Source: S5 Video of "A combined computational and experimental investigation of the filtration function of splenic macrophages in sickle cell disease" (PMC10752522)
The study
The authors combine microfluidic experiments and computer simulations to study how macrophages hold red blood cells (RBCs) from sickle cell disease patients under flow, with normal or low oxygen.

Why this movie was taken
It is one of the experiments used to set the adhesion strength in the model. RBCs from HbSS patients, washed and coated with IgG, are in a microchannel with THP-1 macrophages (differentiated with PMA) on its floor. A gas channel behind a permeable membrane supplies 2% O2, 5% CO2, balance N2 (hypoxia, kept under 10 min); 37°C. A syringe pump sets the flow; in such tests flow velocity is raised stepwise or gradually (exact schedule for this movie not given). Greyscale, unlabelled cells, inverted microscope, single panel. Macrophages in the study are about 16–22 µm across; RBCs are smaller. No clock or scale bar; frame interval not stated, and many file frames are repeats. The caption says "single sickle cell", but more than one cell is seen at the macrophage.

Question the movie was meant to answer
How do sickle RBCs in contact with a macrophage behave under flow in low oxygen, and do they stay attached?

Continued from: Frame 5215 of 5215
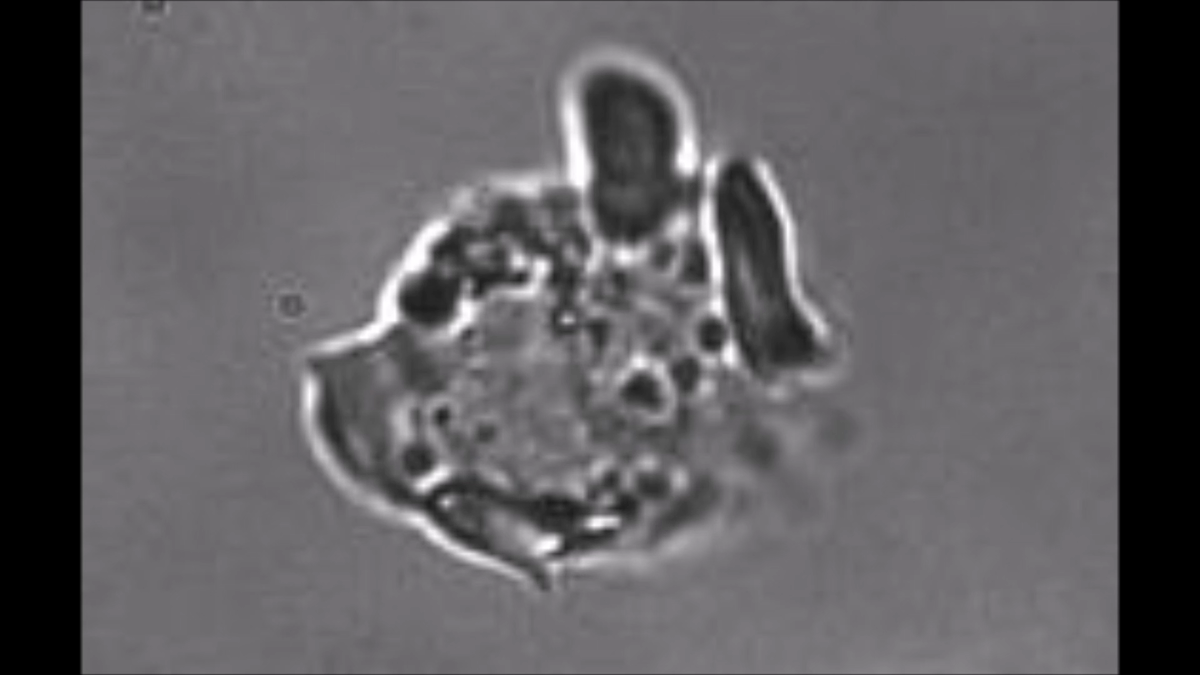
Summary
A macrophage captures IgG-coated red cells probably through Fcγ receptors, and its contacts must resist drag. At 2% O2, HbS polymer makes sickle cells stiff and angular. Times are frame numbers, since real intervals are unknown.

At frame 1 the macrophage holds three sickle cells in almost still fluid. From 712 passing material streaks by, so flow has risen; the upright cell then leans, and the left side advances with it. From about 2150, and regularly from 2737, the group jerks along the flow and partly springs back, probably as drag pulses. Another body passes uncaught at 2638 to 2647. Around 3631 a break hides unknown time, and by 3642 a smooth, angular body sits at the lower left, probably a fourth sickle cell. Near 3673 to 3682 the flank-held cell turns over as a nearby particle is swept off and accelerates. The macrophage creeps in small jerks to 4780, recoils at 4789 to 4807 as the jerks cease, and relaxes slowly to 5215. Refocusing confounds its vesicle traffic.

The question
The movie answers the question partly. Sickle cells in low oxygen stay attached throughout: the original three from frame 1 to 5215 and the probable fourth from 3642. They hold while flow rises (712 onward; 3673 to 3709) and probably pulses (2737 to 4780). They are not static: the upright cell turns, the flank-held cell rolls inward, and the lower cells move with the deforming macrophage. No detachment or definite engulfment is seen.

In the study's normal-oxygen recordings, a normal cell and a pair of sickle cells each turn edge-on and then detach. Each is one example and their flow speeds are not shown, so they do not prove that hypoxia strengthens the hold. In a similar THP-1 chip, sickled cells adhered more in hypoxia, and one held firmly at about 1 mL/h (PMC9963977). Without flow speed here, no detachment force follows.

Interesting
1. The macrophage yields under pulsing drag and recoils when the pulses cease, without losing its cells. The outer cells move about twice as far as the central vesicles, so a soft, anchored body may absorb load that would otherwise reach the bonds. Confidence is moderate, as flow is inferred from few particles. Test: apply known shear steps with floor-fixed and flowing beads, with and without blebbistatin or latrunculin.

2. The upright cell overlaps the macrophage more at 3642 than at frame 1, yet its overlap does not progress afterward. Stiffness alone is a weak explanation: in that chip, sickled cells in hypoxia were engulfed faster, in about 5 minutes against over 20 for unsickled ones (PMC9963977). The time recorded may be too short, drag may oppose uptake, or the cell may simply lie on top. Confidence is low. Test: image F-actin in 3D with a stain for outside-accessible red cells, at several flow speeds.

3. A probable fourth cell appears across the break. Held cells may help trap newcomers, since red cells gathered near already attached ones in that chip (PMC9963977). Confidence is moderate that it is a red cell, low on mechanism. Test: record uninterrupted with membrane-labelled red cells and compare capture rates on loaded and empty macrophages.

